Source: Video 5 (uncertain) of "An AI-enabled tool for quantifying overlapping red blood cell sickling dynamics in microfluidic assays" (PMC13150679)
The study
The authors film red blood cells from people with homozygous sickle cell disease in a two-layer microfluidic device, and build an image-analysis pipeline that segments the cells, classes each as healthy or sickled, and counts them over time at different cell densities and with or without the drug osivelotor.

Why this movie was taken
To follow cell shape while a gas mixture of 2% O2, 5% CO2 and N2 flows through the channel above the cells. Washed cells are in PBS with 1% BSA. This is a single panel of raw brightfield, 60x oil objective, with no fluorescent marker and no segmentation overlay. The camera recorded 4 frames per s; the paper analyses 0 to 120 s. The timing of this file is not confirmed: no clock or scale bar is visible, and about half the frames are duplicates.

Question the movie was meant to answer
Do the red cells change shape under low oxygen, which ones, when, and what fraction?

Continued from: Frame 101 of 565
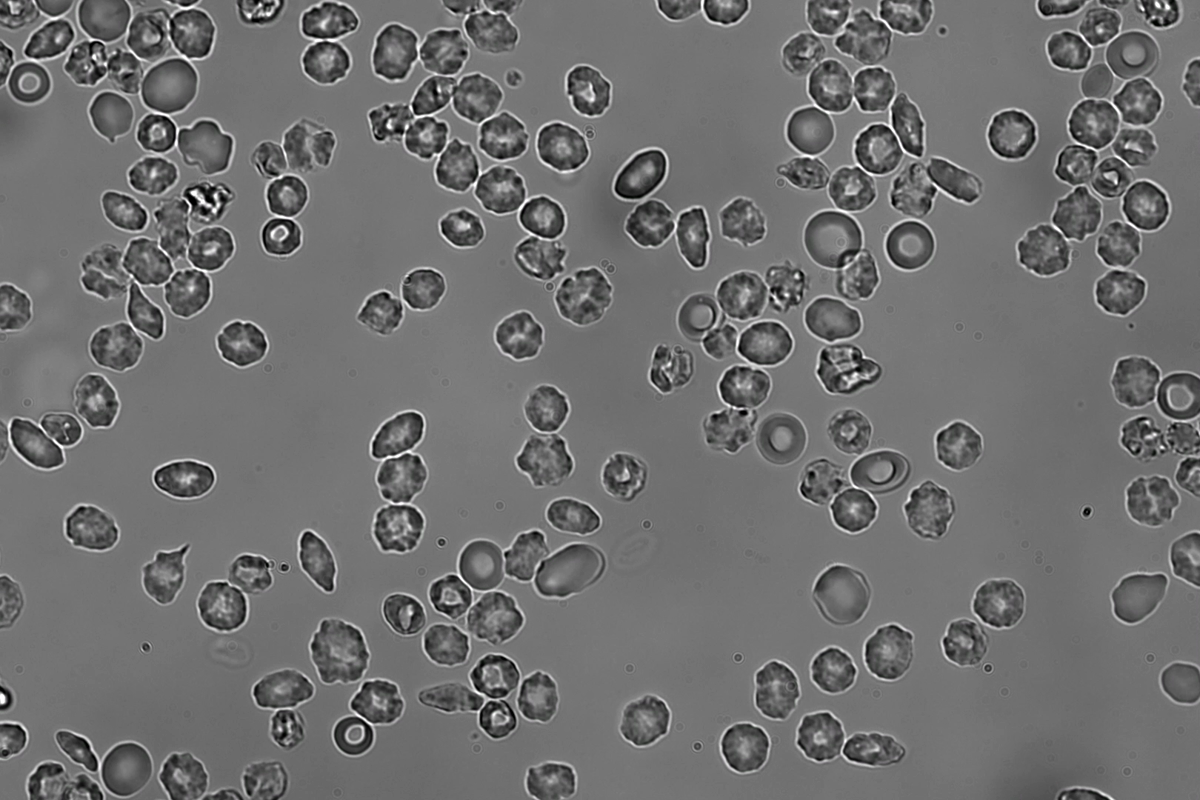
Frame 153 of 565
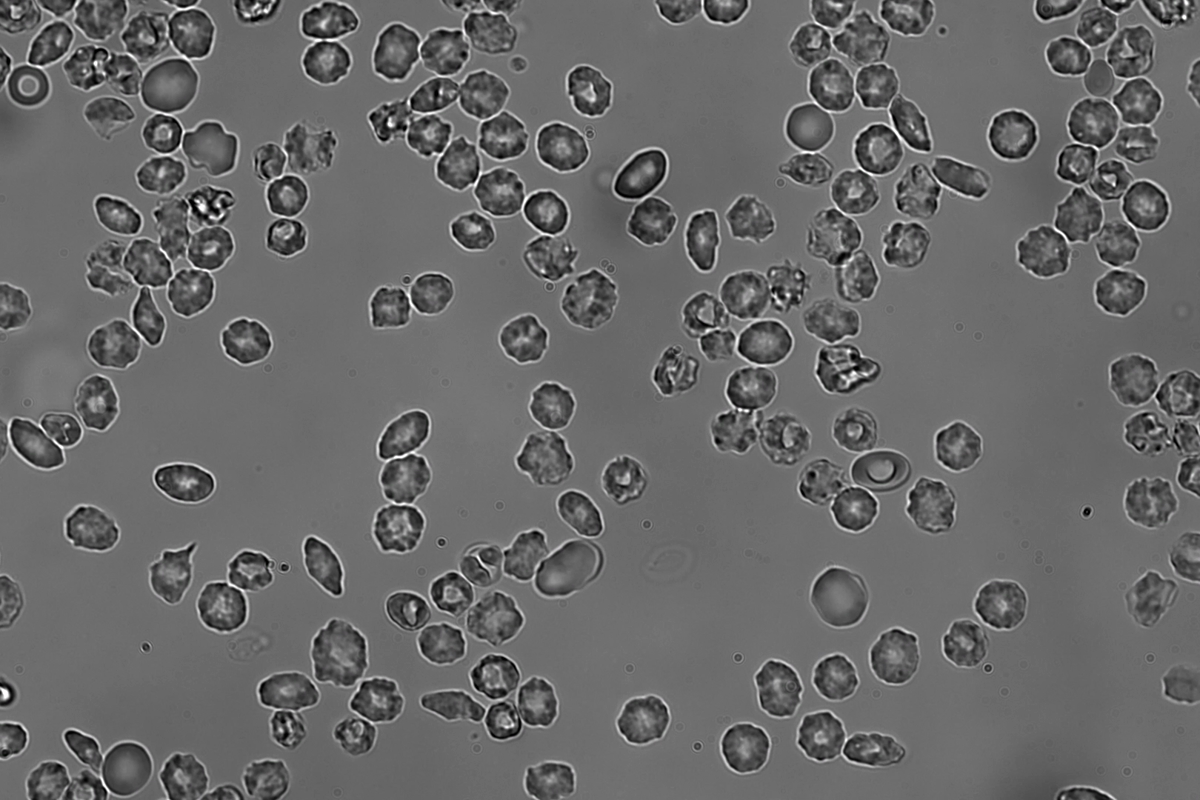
Sickling has reached most of the late responders: about a dozen more cells roughen, probably as HbS in the slower ones outlasts its nucleation delay, and slightly more than nine-tenths of the population is now affected. Most of the target cells that had held out convert one after another. The one low in the central group goes first, its upper neighbour follows, and a small ringed cell near the bottom edge later loses its clean ring; each takes a second or more, slower than the discs of the first wave. The large disc overlapped by an earlier convert also becomes mottled, so that pair differed in delay rather than in ability to polymerise.

Toward the end, a smooth disc in the lower cluster develops bright folds, while the tailed cell at upper left and two pale cells near the right edge become mottled and misshapen. Thin or dilute cells may buckle easily because their membrane is loosely filled. No converted cell visibly recovers.

About ten cells, including the lobed cell, an oval target cell, a ringed target cell near the upper left edge and several large discs, still look smooth. Low HbS concentration, more fetal haemoglobin or transfused donor cells could explain them, as could partial drug protection.

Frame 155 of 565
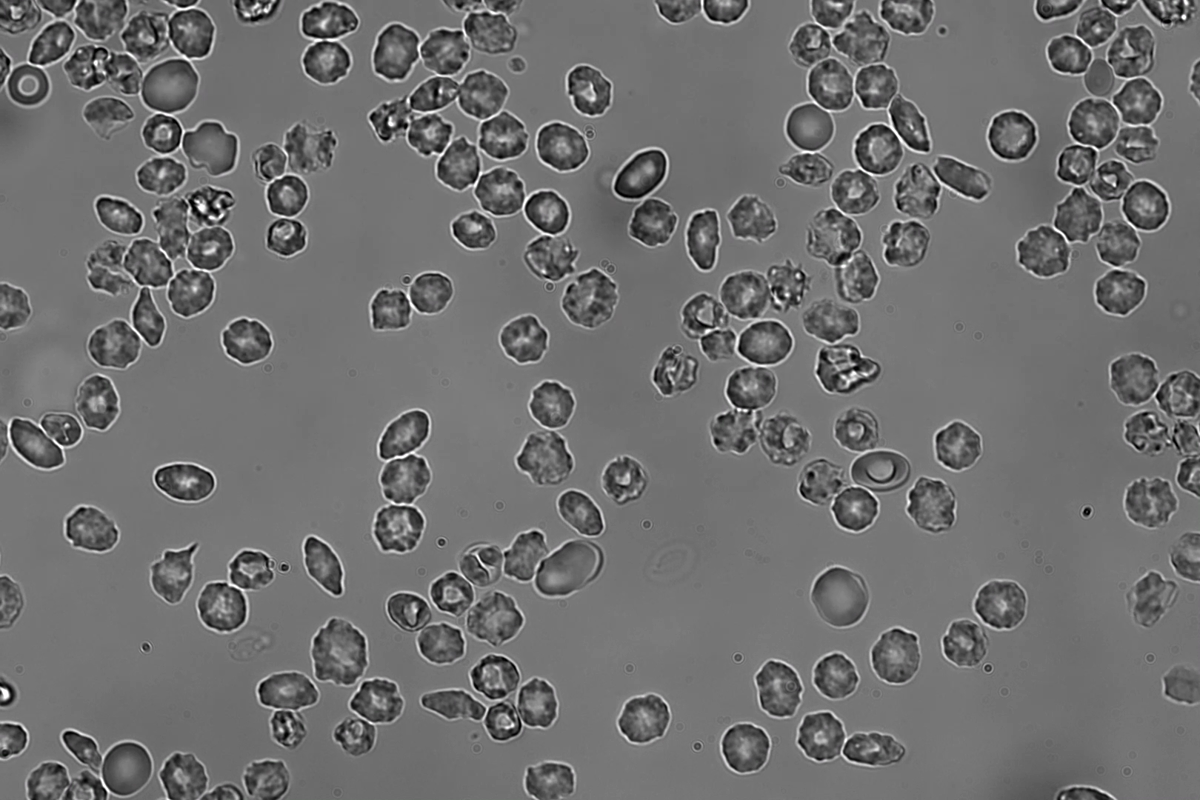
No further cell visibly sickles over this interval, nominally half a second or less, so the population holds near the nine-tenths reached in the last note. In the converted cells, the mottling, scalloped rims and folds keep the same pattern, even in the crumpled target cell and angular cell of the central group. This fits HbS fibres locked into a gel that has largely stopped reshaping the membrane, although slower growth or stiffening inside would not show at this timescale.

The holdouts also stay smooth. The oval target cell keeps a clean central ring while touching roughened neighbours, and the large isolated disc below it only shifts or rocks slightly. Their resistance is therefore probably internal, but the interval is too short to separate a very long nucleation delay from true protection by dilute HbS, fetal haemoglobin, donor haemoglobin or osivelotor.

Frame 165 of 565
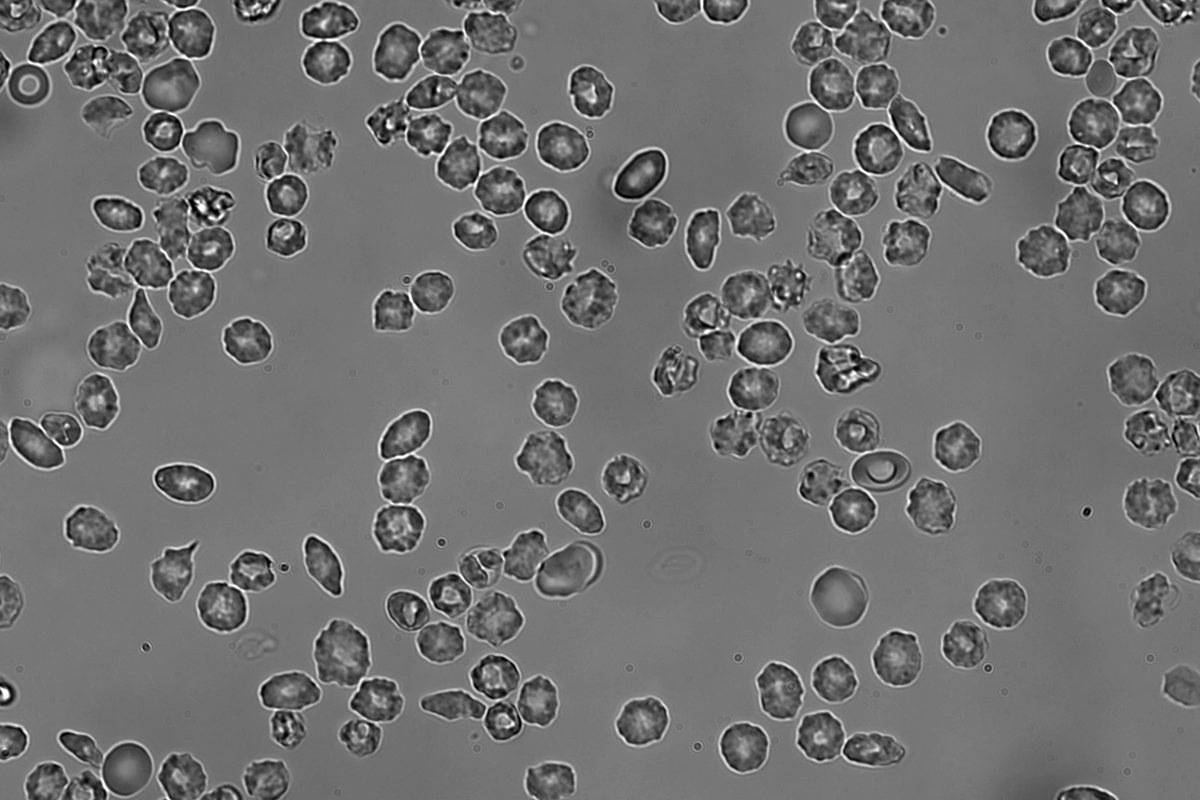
Sickling is now down to its slowest cells, and in the large disc of the upper left group HbS polymer is probably just becoming visible. Its round contour turns faintly polygonal, and its contents stop being even: a darker patch with a sharp edge gathers on the side touching its roughened neighbours, while the rest pales. The change unfolds over a nominal two to three seconds instead of a fraction of one, which fits a few fibre domains growing in dilute haemoglobin. The big oval cell ending the lower central group shows a fainter version, with a slight dark smudge inside and a clear crescent at one end, so it may be starting too.

The lobed cell near the disc also rearranges, its notched rim becoming slightly more clover-like around a still smooth interior; whether polymer drives this is unclear.

The pale, already misshapen cell near the right edge keeps deforming: its contents draw into a blotchy, lumpy body and leave a thin arc where its tip was. Most other sickled cells keep their texture, as expected of a set gel. The oval target cell and the isolated large disc remain smooth, so the affected share stays a little above nine-tenths.

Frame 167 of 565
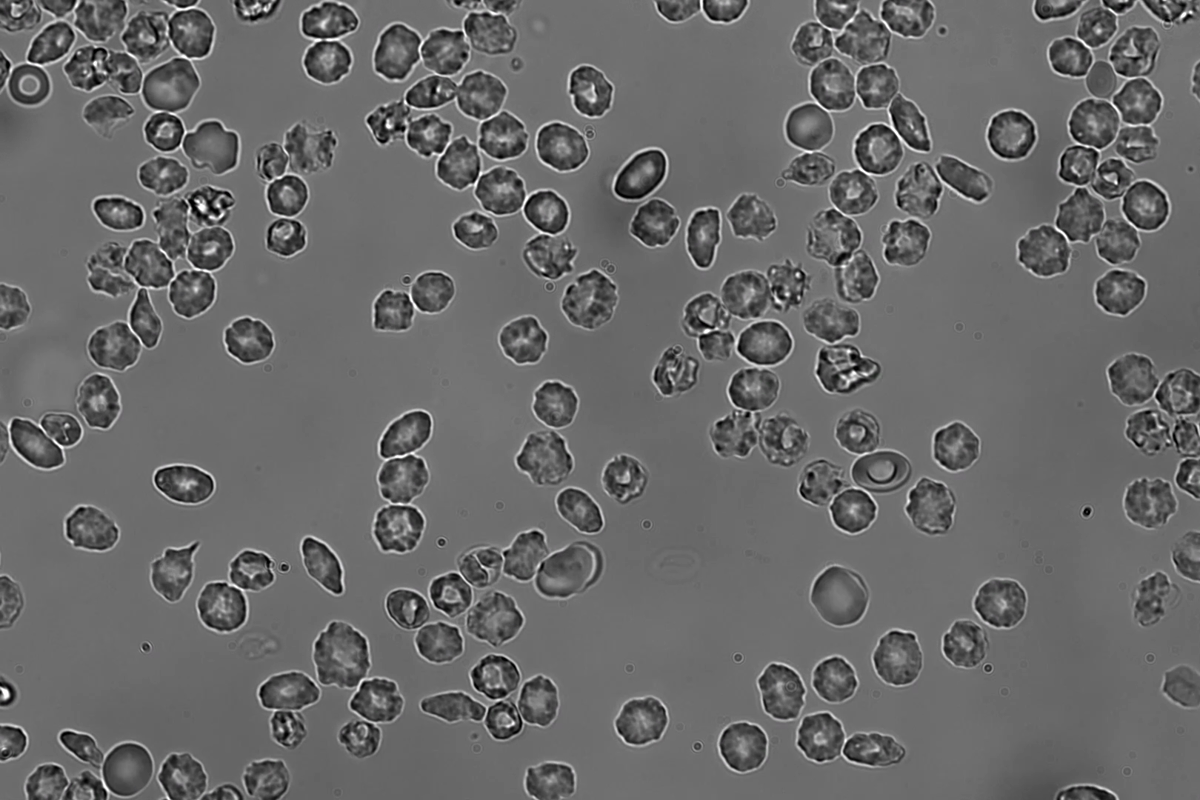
Over this interval, nominally half a second or less, no further cell begins to sickle, but the slow conversion in the upper left group continues. The large disc's dark patch stays on the side touching its neighbours while the pale area beside it becomes clearer, so haemoglobin is probably still collecting around a few growing fibre domains. The roughened cells keep their mottling and scalloped rims, and the folded angular cell keeps its creases, as expected if HbS fibres are held in a set gel.

The oval target cell still has a clean ring and smooth rim between roughened neighbours. The large isolated disc also has an even interior. The small crescent at one shoulder of its rim has been there since the start, so it is a standing membrane fold and not a sign of polymer.

The pale, misshapen cell near the right edge shifts only slightly and keeps the faint arc beside its lumpy body. The arc lies where the cell's tip was a few seconds ago, so it is more likely slack membrane left behind as fibres gathered the haemoglobin than an adjacent ghost.

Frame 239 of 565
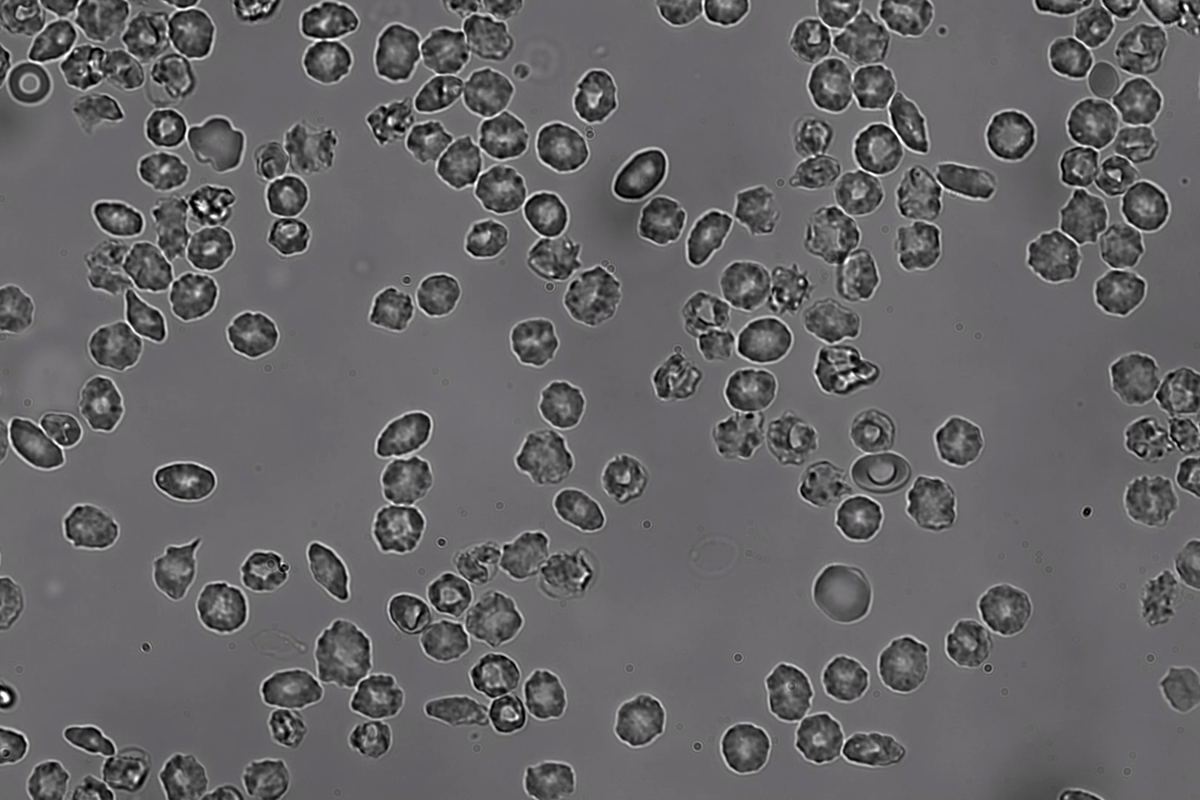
The slowest cells now complete their sickling, and they do so differently: HbS polymer probably gathers into a compact gel and pulls away from part of the membrane instead of roughening the whole cell. The smooth, round cell in the upper right group shows the order. Its contents first darken to one side, leaving a pale crescent, then condense into a grainy lump inside a thin, still rounded envelope, and change little afterwards. The large disc in the upper left group, already uneven, and the big cell ending the lower central group reach similar states early in the interval. The large disc near the bottom left edge goes last, about halfway through: one side darkens first, then the contents pull together into a lump over several seconds.

This slow, one-sided course supports the slack-membrane reading. These cells may hold too little haemoglobin for fibres to fill them, although some leakage cannot be excluded.

The affected share is now about 95%. The oval target cell, the ringed target cell near the upper left edge, the dark oval, the clover-like cell and the large isolated disc keep smooth interiors. Such late conversions show that prolonged smoothness alone is not proof of protection.

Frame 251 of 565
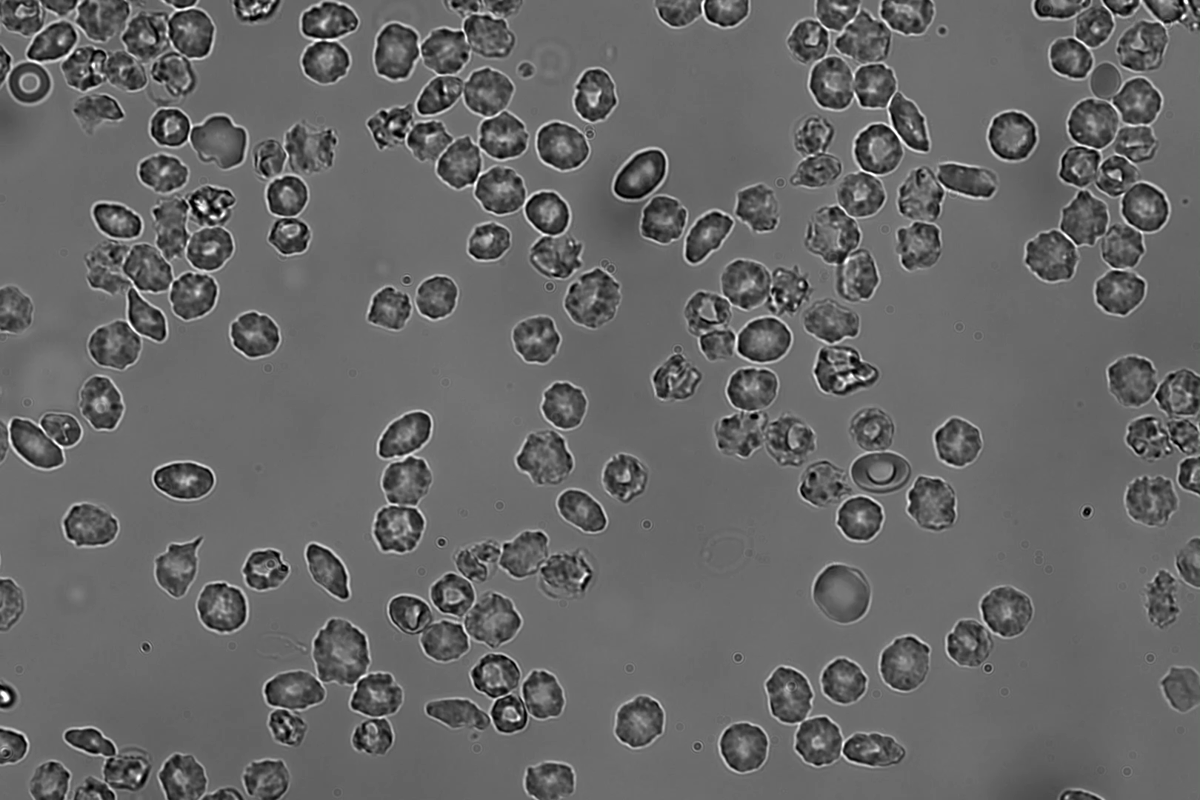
No further cell clearly sickles over this nominal three seconds, so the population stays just above nine-tenths affected, near a plateau. The converted cells shift or rock slightly but carry the same mottling and scalloped rims with them, as expected of contents held in a HbS gel. The late converters also hold their state: the grainy lump stays condensed inside its thin, rounded envelope, with no visible spread back into the pale space. The polymer is therefore neither visibly melting nor still contracting at this timescale.

The oval target cell, the large isolated disc and the clover-like cell keep smooth interiors. The clover-like cell's lobes shift only subtly, which does not establish internal fibre growth.

Two faint, nearly empty outlines, one between the lower central group and the large disc, drift slightly while nearby cells barely move. They are probably haemoglobin-poor ghosts, already present at the start of this interval, so they do not show that sickling is lysing cells now.

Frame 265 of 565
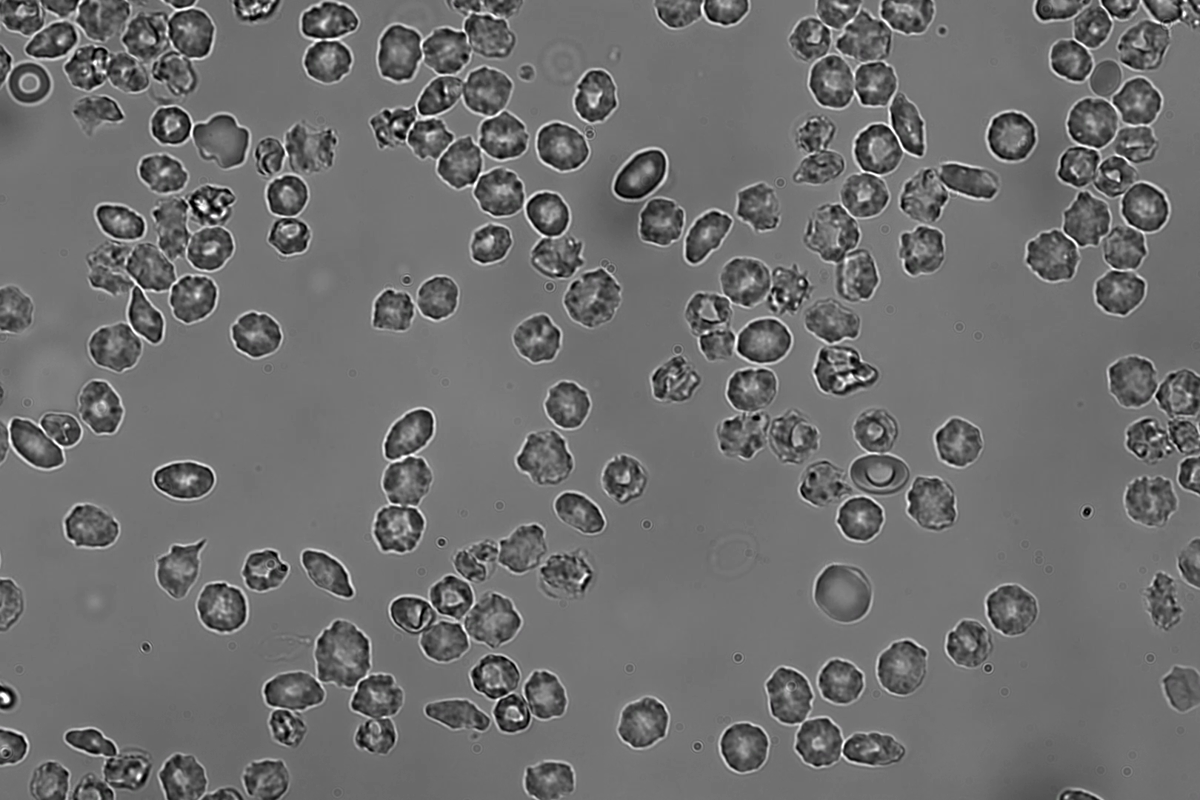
The population stays on its plateau, just above nine-tenths affected: no smooth cell clearly sickles over this nominal few seconds, and no sickled cell recovers. Most HbS able to polymerise under this gas has probably already done so, leaving fibre gels that hold the cells in shape. The slender, pointed cell left of the lower central group turns slightly but keeps its tapered ends, as a stiff body would, although an irreversibly deformed skeleton could do this without much polymer. The scalloped cells around it also keep their lobes and mottling while they shift or rock.

The oval target cell and large isolated disc remain smooth, and the clover-like cell keeps an even interior despite another subtle shift in its lobes. Its mobile outline contrasts with the set cells and suggests that it is still deformable, although tilting could contribute. The haemoglobin-poor ghosts persist with no visible new lysis.

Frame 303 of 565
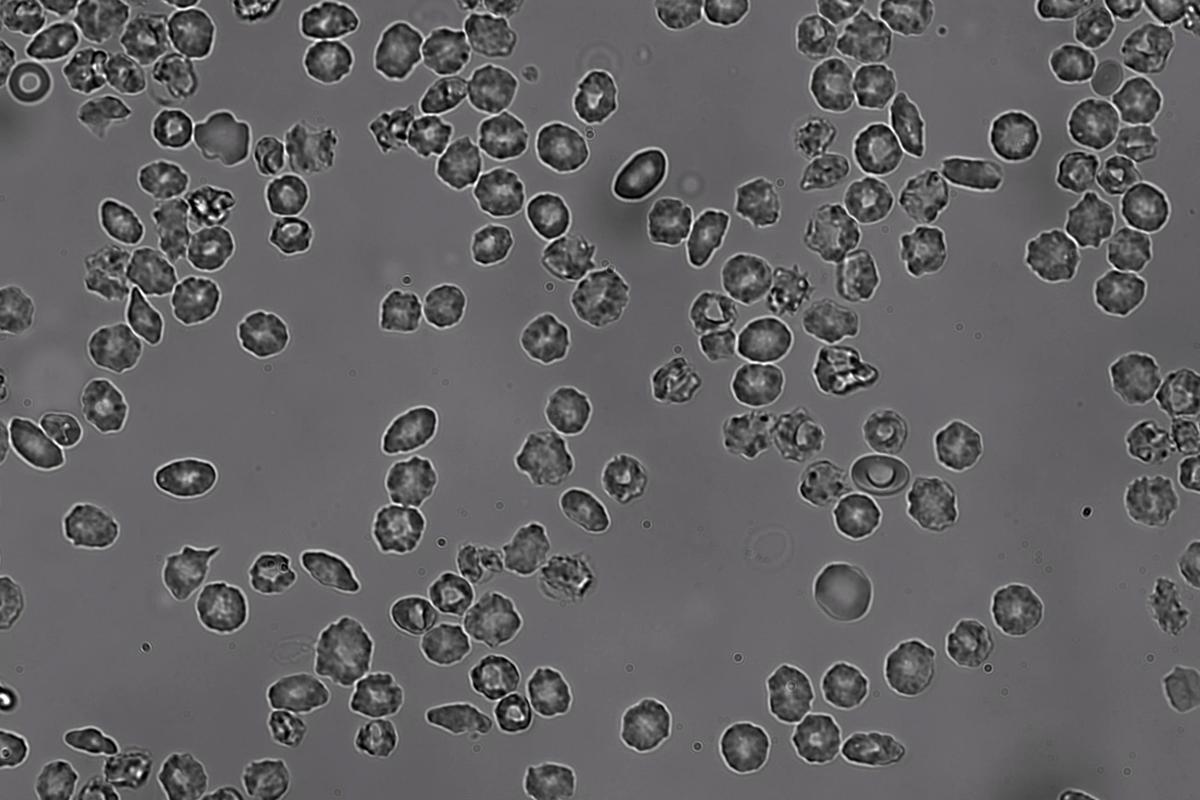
The population remains on its plateau, just above nine-tenths affected: no smooth cell clearly sickles over this nominal nine to ten seconds, and none recovers. Continued low oxygen is probably holding HbS in fibre gels. The grainy, elongated cell below the dark, smooth oval shows how set its contents are. It tilts upright, swings back and then turns upright again, looking angular or notched as it does so, so this is a mottled cell rocking rather than fibres newly deforming it. The tailed cell at lower left likewise keeps its tail and mottled body as it turns.

The oval target cell, large isolated disc and dark oval stay smooth. The clover-like cell also keeps an even interior while its outline becomes squarer, which again fits a deformable body without visible polymer, although tilting is possible. The ghosts drift farther than most cells, probably carried by weak fluid motion while the heavier, settled cells lag. No new lysis is visible.

